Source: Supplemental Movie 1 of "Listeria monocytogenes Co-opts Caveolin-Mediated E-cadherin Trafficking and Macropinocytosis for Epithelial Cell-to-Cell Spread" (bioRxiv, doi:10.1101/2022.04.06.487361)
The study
Listeria enters host cells, moves inside them by actin-based motility and can pass directly into neighbouring cells. The authors ask what part the host adhesion protein E-cadherin plays in this, using A431D human epidermoid carcinoma cells, which lack their own E-cadherin and can be given chosen versions of it.

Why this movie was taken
It compares two infected monolayers side by side. Left ("WT E-cad"): every cell expresses full-length E-cadherin. Right ("1:100 WT:Null E-cad"): one expressing cell per 100 cells without E-cadherin; the rare expressing cell is included because the bacteria need E-cadherin to enter from outside. Red: bacteria making mTagRFP from the actA promoter, which switches on in the host cytosol. Blue: host nuclei (Hoechst). The legend lists no E-cadherin colour. Gentamicin in the medium kills extracellular bacteria. 20X objective; printed clock from 6 to 11 hours, taken to be after infection. Frame interval uncertain: 3 min in the legend, 5 min in the methods. Scale bars 50 µm.

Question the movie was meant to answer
How does the distribution of bacteria change over time in each monolayer, and do the two differ?

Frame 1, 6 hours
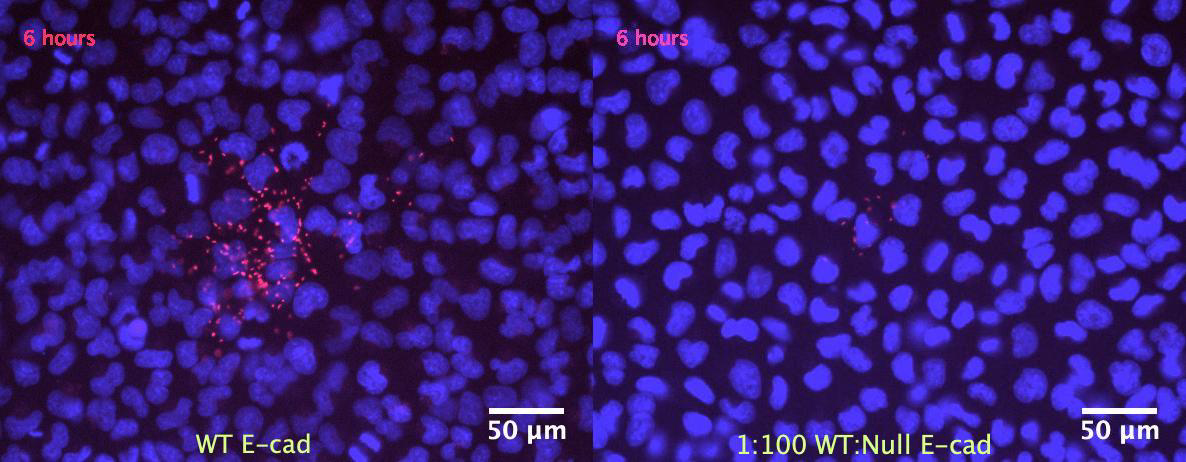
Listeria enters these epithelial cells when its surface protein InlA binds E-cadherin, then escapes its vacuole into the cytosol. There ActA recruits the host Arp2/3 complex, and the resulting actin tail drives the bacterium about. Where it pushes out the membrane at a cell contact, the neighbour can engulf the protrusion, and the bacterium escapes again. Because gentamicin kills bacteria outside cells, a growing focus should mainly reflect replication plus direct cell-to-cell passage. E-cadherin both admits bacteria and holds neighbours together; the rare expressing cell in the mixed monolayer allows entry, so spread through E-cadherin-null neighbours can be tested separately.

By 6 hours the two foci already differ. In the WT monolayer, well over a hundred mTagRFP-positive bacteria, many of them separate rods, lie among a couple of dozen nuclei across roughly 150 µm including outliers. They have therefore reached the cytosol and probably crossed several cell borders, though borders are unlabelled. Condensed chromosomes in a bar and a ring show host cells dividing within this focus. In the mixed monolayer, only a dozen or two bacteria sit around one or two nuclei, about 35-40 µm across, but two faint rods already lie some 55 µm away beside other nuclei, so a few may have passed on. Later entry, fewer founders, slower growth or poorer spread could each explain the smaller focus, and the WT nuclei are also somewhat more crowded.

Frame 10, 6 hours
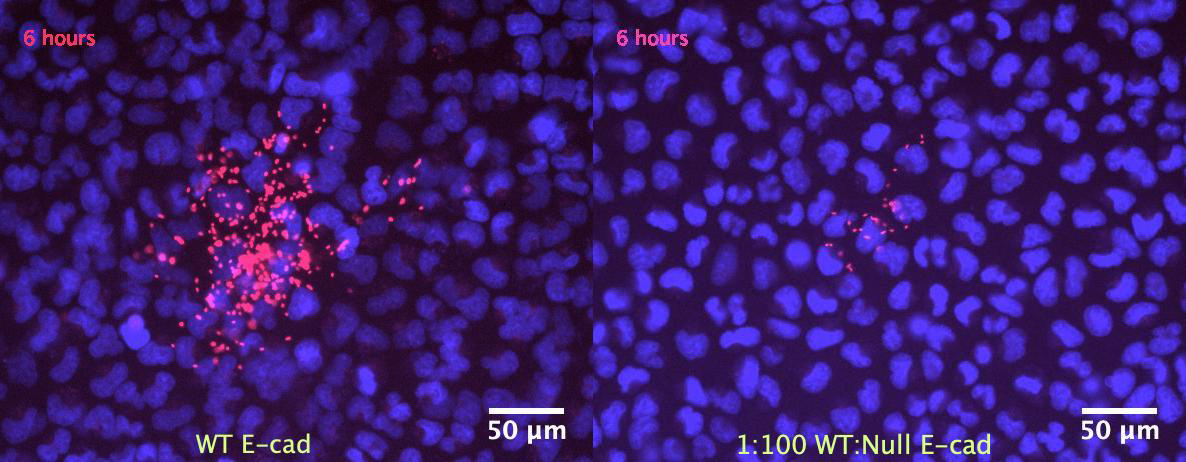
In both monolayers the bacteria are multiplying and moving on over about 45 minutes. In the WT monolayer, Listeria mostly fills in territory it already held. The rods now crowd around the central nuclei, while the outer boundary advances only locally, by about 20-30 µm on one flank. The few scouts on the opposite side have become a satellite group of about ten, probably by dividing where they landed, perhaps with new arrivals. A431D cells elsewhere support a doubling about every 80 minutes (PMC11838505), so this interval allows only about half a doubling. Individual bacteria brighten sharply in the first ten minutes while their number hardly changes; mTagRFP accumulation or better focus therefore explains part of the gain. Both host cells caught in mitosis separate their chromosomes, one within ten minutes and the other after at least 35, so division still completes among the bacteria.

In the mixed monolayer, bacteria rise to about thirty and scatter among several nuclei, with a thin trail now joining the cluster to the outliers roughly 50 µm away. That suggests passage into E-cadherin-null neighbours, which would mean spread is not blocked, although unlabelled borders and an unidentified expressing cell leave this unproven. Nearby uninfected nuclei also shift and change shape, so carriage by moving host cells could contribute.

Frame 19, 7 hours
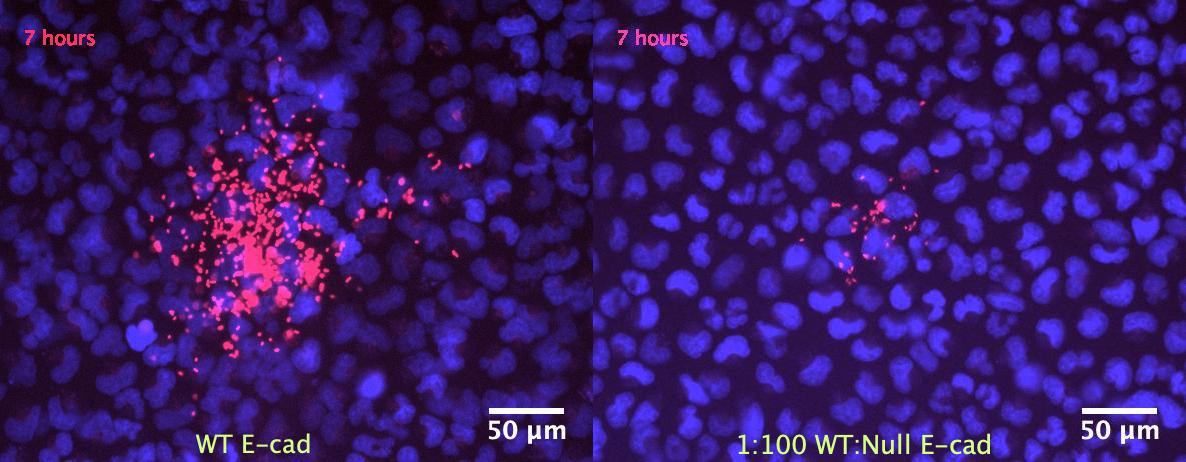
In the WT monolayer, Listeria is both packing the cells it already occupies and sending a minority far ahead. Rods near the focus centre merge into dense masses, so replication there probably outpaces export. Meanwhile single bacteria now lie roughly 30 µm beyond the old edge at two opposite margins, and the satellite group also extends outward. Actin-based motility elsewhere runs at about 0.1-0.2 µm/s, enough to cover 30 µm in minutes, so winding paths and border crossing probably limit the advance.

In the mixed monolayer, bacteria rise only modestly, to perhaps forty or fifty. A tight cluster persists against one nucleus while other rods scatter around its neighbours, and only single rods reach 15-20 µm past the old edge. The outlying trail has not seeded a second focus. Rods rearrange while adjacent nuclei mostly keep their places, which makes host-cell carriage less likely. The fractional growth looks comparable in the two foci, so starting number or timing could still explain much of the size gap.

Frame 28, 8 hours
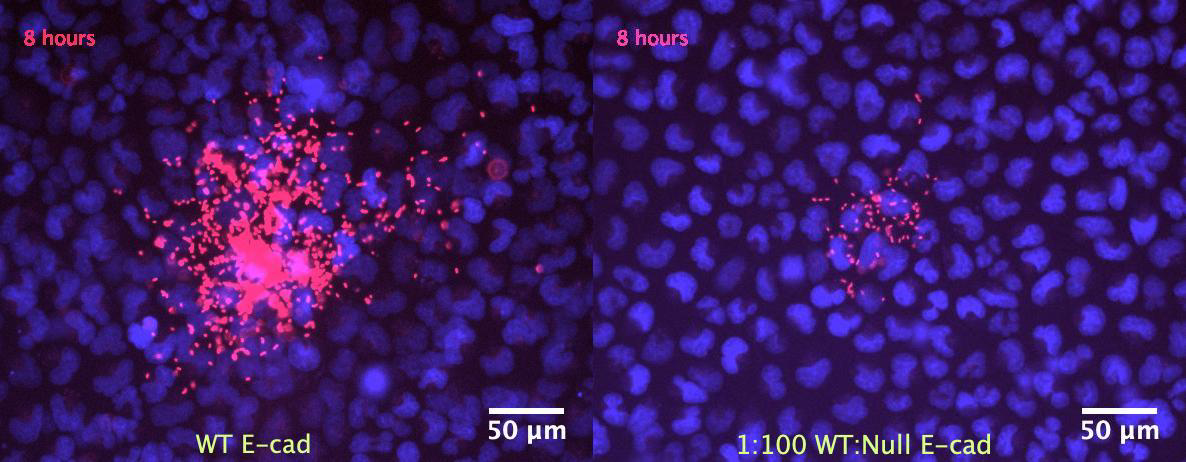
In the WT monolayer, Listeria continues to fill host cells at the centre while sending more bacteria outward. Rods around the central nuclei have merged into a nearly continuous mass, consistent with cytosolic replication outpacing export there. The Hoechst-stained nuclei beneath stay in place, so the heavily loaded cells do not appear to be detaching. The former satellite is now a broad, sparse arm of separate rods joined to the main focus, with a few scouts about 40 µm past its old tip. Such spacing fits bacteria moving on before building local clusters.

In the mixed monolayer, bacteria nearly double, to perhaps seventy, while the focus widens only from about 75 to 85 µm. The tight cluster has loosened, spreading rods around the same few nuclei and their nearest neighbours; motility is therefore probably intact. Proportionally these bacteria gain at least as fast as those in the WT focus, so slow replication is not what keeps the focus small. The distant scout position now holds two or three rods, perhaps after division. Less efficient exit into new cells is plausible, although WT's larger population would also produce more scouts by chance.

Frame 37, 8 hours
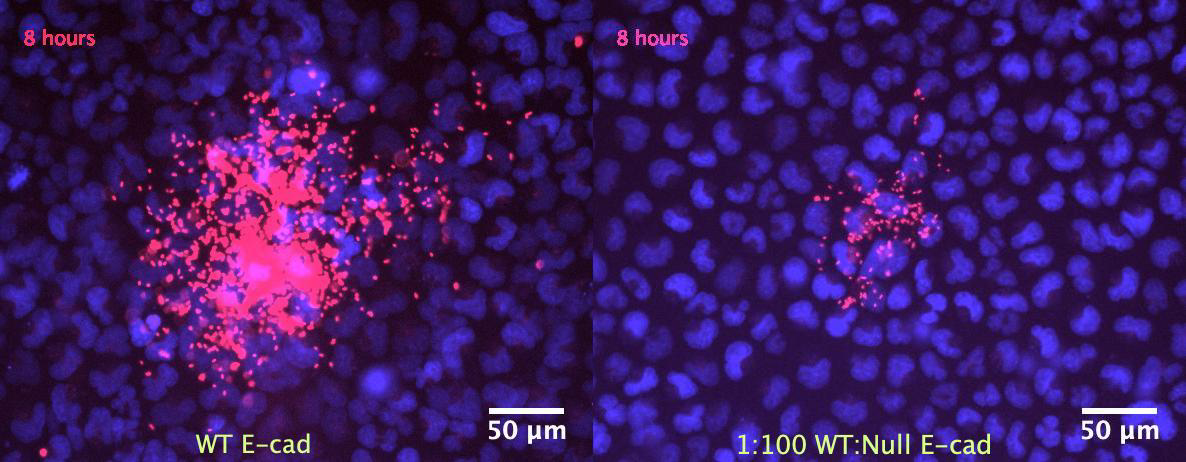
In the WT monolayer, Listeria spends this interval mainly consolidating cells it has already reached. The dense mass over the central nuclei widens, a second mass above it thickens and nearly joins it, and rods fill in the flanks and the base of the outlying arm. The arm's most distant scouts stay near their old limits, but the main focus gains about 15-20 µm at its upper and lower margins, so the frontier slows without stopping. Scouts open territory; their offspring, probably with later arrivals, then populate it. Separately, a compact mTagRFP-bright body about 5 µm across drifts in and settles roughly 50 µm beyond the arm's tip. It shifts position between observations, so it is probably material shed from infected cells, not a bacterium passed from a neighbour. The merged signal can no longer be counted, and accumulating mTagRFP may exaggerate the gain.

In the mixed monolayer, bacteria rise to about a hundred, with their signal nearly doubling in area. They shift among the same nuclei, gathering around an upper group and a smaller lower one, while a few rods reach 15-20 µm farther toward the distant scouts, which remain only a handful. The edge moves out by roughly 8 µm on average, slightly less than in WT despite the faster proportional growth. Replication and movement therefore both continue, which leaves export as the likelier point of difference.

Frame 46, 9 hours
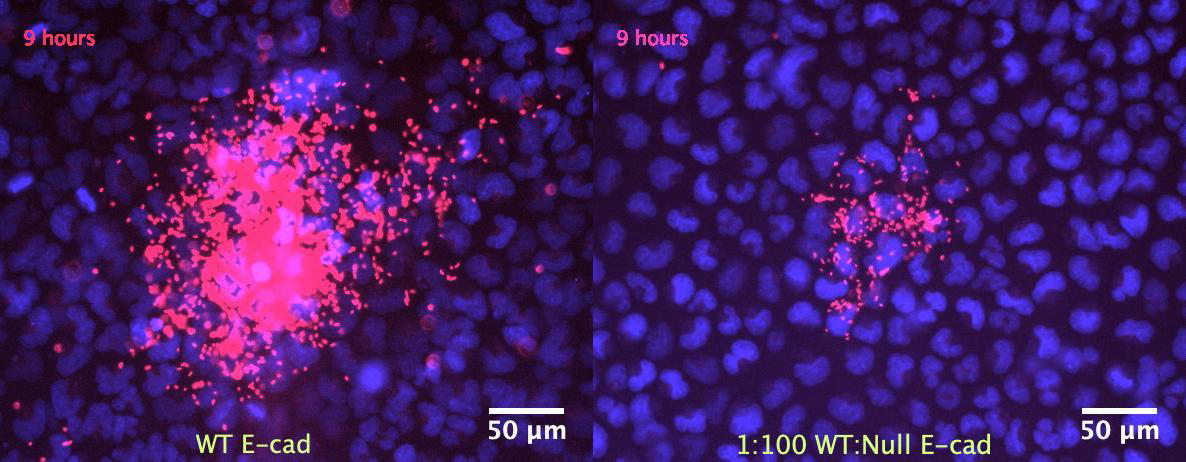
In the WT monolayer, Listeria again mainly multiplies inside cells it already holds: the two dense masses have joined into one, and rods thicken the lower flank and the arm. The frontier gains about 10 µm on average. Central host nuclei mostly show through and stay in place, but one now appears as a compact, round, very bright Hoechst spot in the middle of the mass. Its cell may be rounding up, though overlapping mTagRFP glow hides its condition.

In the mixed monolayer, bacteria rise to more than 160 and the focus makes its largest advance so far, gaining about 20 µm at its lower end and 15-25 µm on parts of both flanks. Rods also line the gap to the distant scouts. Passage into E-cadherin-null neighbours therefore looks increasingly likely; bacteria remain mostly separate rods and do not pile up as they would if trapped. Their signal grows proportionally faster than in the WT focus, where merging hides some gain, so slower replication is an unlikely reason for the smaller population; fewer founders or a later start remain possible. A single bright spot also appears about 175 µm from this focus with no trail leading to it. It cannot be explained by stepwise passage through visible neighbours and may have arrived by another route.

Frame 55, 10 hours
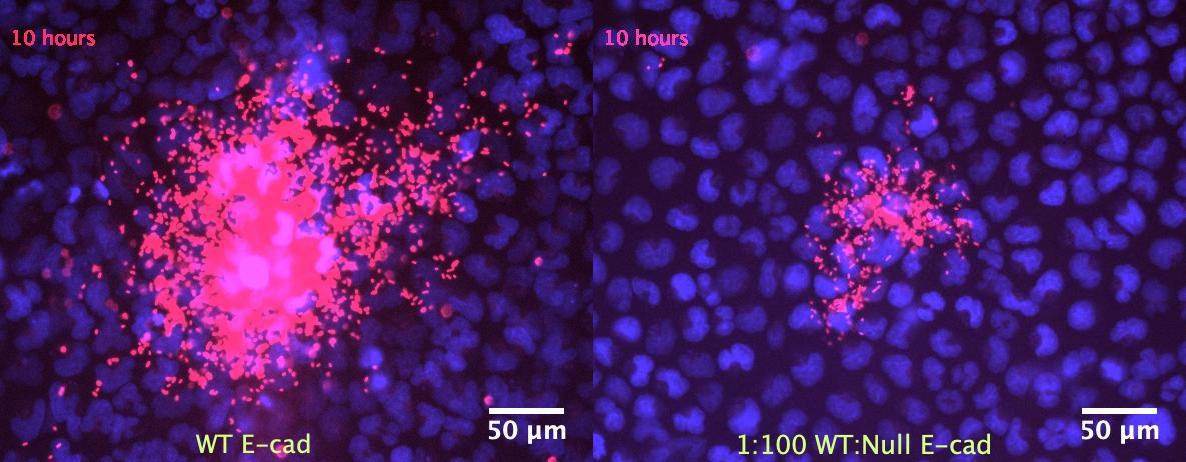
In the WT monolayer, Listeria keeps multiplying in the core while its offspring populate ground opened by scouts. The mass closes most remaining gaps around the central nuclei, rods thicken the arm and flanks, and a few singles reach roughly 20 µm past the old edge on the flank opposite the arm. Some marks there are round or ring-like and look like settled material from above, so not all of that gain is cell-to-cell spread. The round bright nucleus in the mass has widened to about 20 µm; its cell may be rounding or being lifted, but mTagRFP saturation and defocus prevent a firm call. The hazy Hoechst patch at the upper margin was there at 6 hours, before rods reached it, so it does not show infected cells lifting. The bright body beyond the arm now lies among several rods around one nucleus, which suggests that it seeded, or marked, a new infected site.

In the mixed monolayer, bacteria rise past two hundred, mostly by crowding around an upper group of nuclei. The edge gains only about 10 µm on one flank, the lower end does not advance, and the path to the distant scouts has thinned. Bacterial signal rises by about 70% while the occupied area grows by about 15%, which fits limited exit, though passage is not excluded. The remote spot has become three rods beside one nucleus, so those bacteria are probably intracellular and dividing.

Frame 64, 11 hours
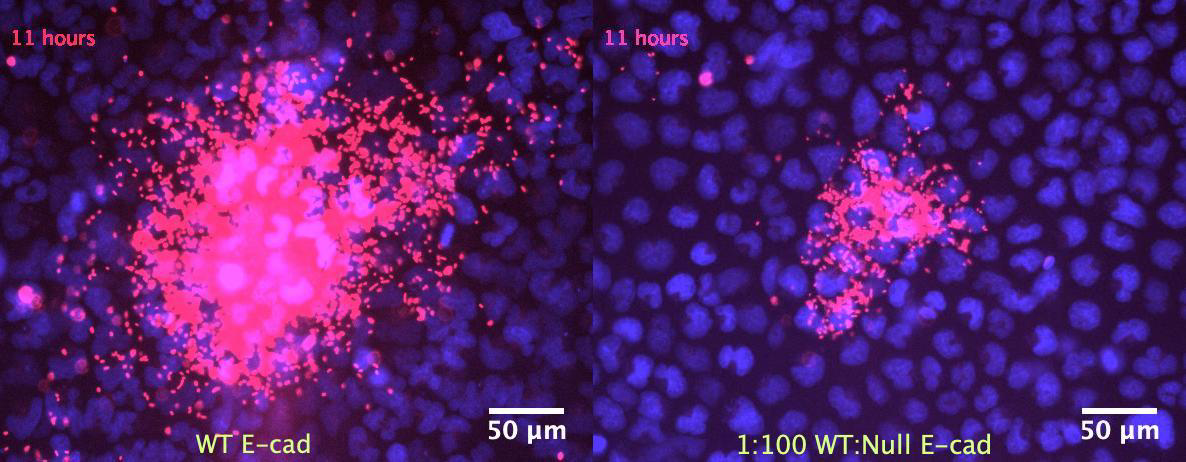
In the WT monolayer, Listeria keeps filling and widening the core while a thin fringe moves out. The mass fuses with the base of the arm, rods now crowd the hazy Hoechst patch at its upper margin, and marks lie perhaps 20-30 µm past the old edge on the flank opposite the arm, some of them separate rods and some round bodies. The rounded nucleus slides about 15 µm within the mass while most neighbours keep their places, making a rounded, loosely held host cell more plausible, though mTagRFP saturation still hides its fate. Beside the arm another host cell condenses its chromosomes and forms a metaphase bar, so cells close to the bacteria still enter mitosis. Larger round bodies carrying mTagRFP and apparently Hoechst signal appear within minutes far from both foci, joining smaller ones already present. These are probably drifting shed cells or remnants.

In the mixed monolayer, rods crowd into merging clumps around the upper and lower nuclei, while the edge gains about 6 µm on average against about 10 µm in WT. Replication still outpaces expansion. At least three hundred bacteria can be separated here, yet they occupy only about as much ground as roughly half that number did in the WT monolayer early in its sixth hour, so population size alone does not explain the area gap. The remote group far from this focus persists as a few scattered rods.

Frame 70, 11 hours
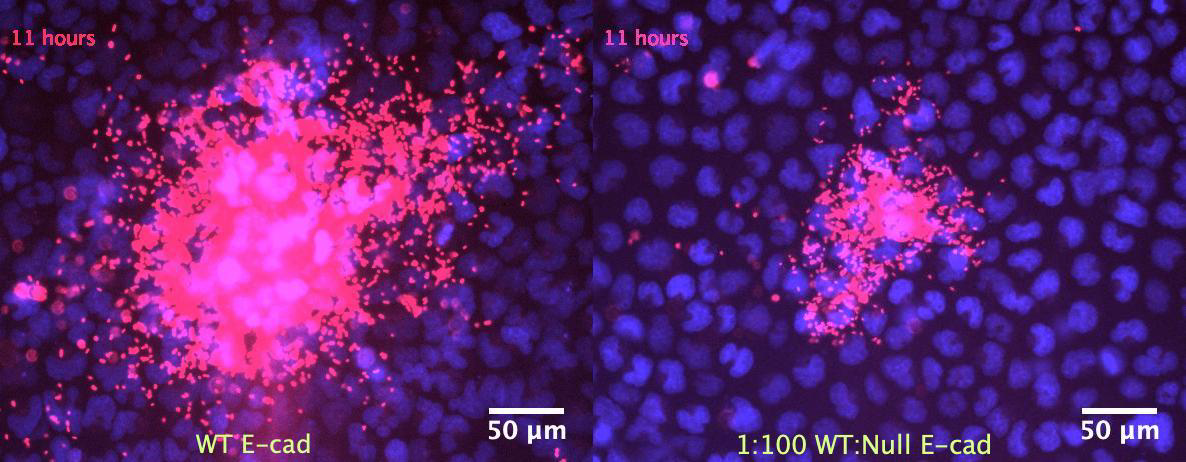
In the WT monolayer, Listeria mainly packs host cells at the core and the base of the arm, where rods fuse with the central mass and crowd over the hazy Hoechst patch. The outer fringe reshuffles with little net gain. Core nuclei blur into a pale glow, perhaps because loaded cells are lifting, but the densest part of the mixed focus now shows a similar glow, so mTagRFP saturation alone could produce it. Beside the arm, one host cell has kept its chromosomes in a metaphase bar for about 40 minutes, tilting without separating. A cell in the early WT focus waited at least 35 minutes before it divided, so this is not yet evidence of delay.

In the mixed monolayer, rods thicken around the same nuclei and join the upper and lower groups, while the main edge moves out by only about 5 µm, its usual pace for half an hour. The distant scouts have grown into an outpost of about twenty rods around several nuclei, so passage between cells continues, slowly. For the same amount of bacterial signal, this focus covers only about 70-75% of the ground the WT focus did, which favours less efficient spread over a simple late start. Round spots beyond one flank look like settled material. The largest round bodies stay where they appeared, so they are probably settled remnants, but the remote group has reached about eight small rods and is better read as a new infected site.

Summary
Listeria enters through InlA-E-cadherin binding, multiplies in the cytosol and moves on ActA-driven actin tails. Protrusions engulfed by neighbours pass infection on, and gentamicin limits reseeding from outside.

At 6 hours the WT monolayer already held well over a hundred mTagRFP-positive bacteria across about 150 µm, outliers included. By 7 hours scouts lay well ahead of a thickening core. By 8 hours an isolated satellite had become a broad arm, and from 8 to 11 hours growth merged the core while offspring filled ground the scouts had opened. By 11 hours the fringe spanned at least 250 by 380 µm and met the field edges, though some outlying marks were settled round bodies.

The mixed monolayer began with a dozen or two bacteria around one or two nuclei, plus two outliers. They multiplied at least as fast proportionally, yet spread slowly from one group of nuclei. By 11 hours the main focus was about 130-150 µm across, merging into clumps, with an outpost of about twenty rods nearby.

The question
In the WT monolayer, bacteria form a growing core with a wide, scattered fringe. In the mixed monolayer they form a smaller, more compact focus. The movie answers clearly that these distributions differ, but only partly that E-cadherin causes it.

WT started ahead, so final size is a poor test. Two comparisons depend less on the head start. The average edge advanced about 14 µm per hour in WT and 9 in the mixed focus; a similar gap holds when both pass through the same range of bacterial signal. At equal signal, the mixed focus at 11 hours covered about 70% of the area WT had covered before 8 hours, a real but moderate difference. In models of focus growth, long-term frontier speed depends on bacterial dispersal and replication, not on the number of founders (PMC6363384), and replication was not visibly slower here. This favours less efficient spread among null cells, but not a block. One focus per condition, somewhat denser WT nuclei, merged signal, unlabelled borders and an unidentified expressing cell prevent proof.

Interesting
1. WT spread is uneven. The few scouts present at 6 hours became an arm by 8 hours, so rare long-range bacteria may set the focus's shape, as pioneers do in MDCK cells (PMC6363384). I am confident of the pattern, less of the cause. Tracking photoconvertible bacteria against a membrane marker would separate local division from later arrivals.

2. New sites arose far from both foci. Near the WT arm a drifting bright body settled and rods later surrounded it; about 175 µm from the mixed focus a lone spot at 9 hours became about eight rods by 11. Shed, membrane-enclosed bacteria escaping gentamicin could explain both, as could late reporter onset. I am confident that separate rods appeared, but not of their route. Imaging a membrane label, with medium flow to remove shed material, would test it. Lifting of WT core cells is less certain: one nucleus rounded and slid, but saturation could produce the general glow, and in MDCK cells mounding begins later, around 16 hours (PMC9257086).

3. Many nuclei far from bacteria, clearest in the mixed monolayer, changed from oval at 6 hours to notched or kidney-shaped by 7 hours; the markedly indented share rose from about 15% to 40% and then held. The change looks real, though fading Hoechst makes notches easier to see, and its cause is unknown. Hoechst and light stress, altered cytoskeletal tension or secreted host signals are possible. Uninfected wells, imaged with and without Hoechst, would separate imaging stress from infection.

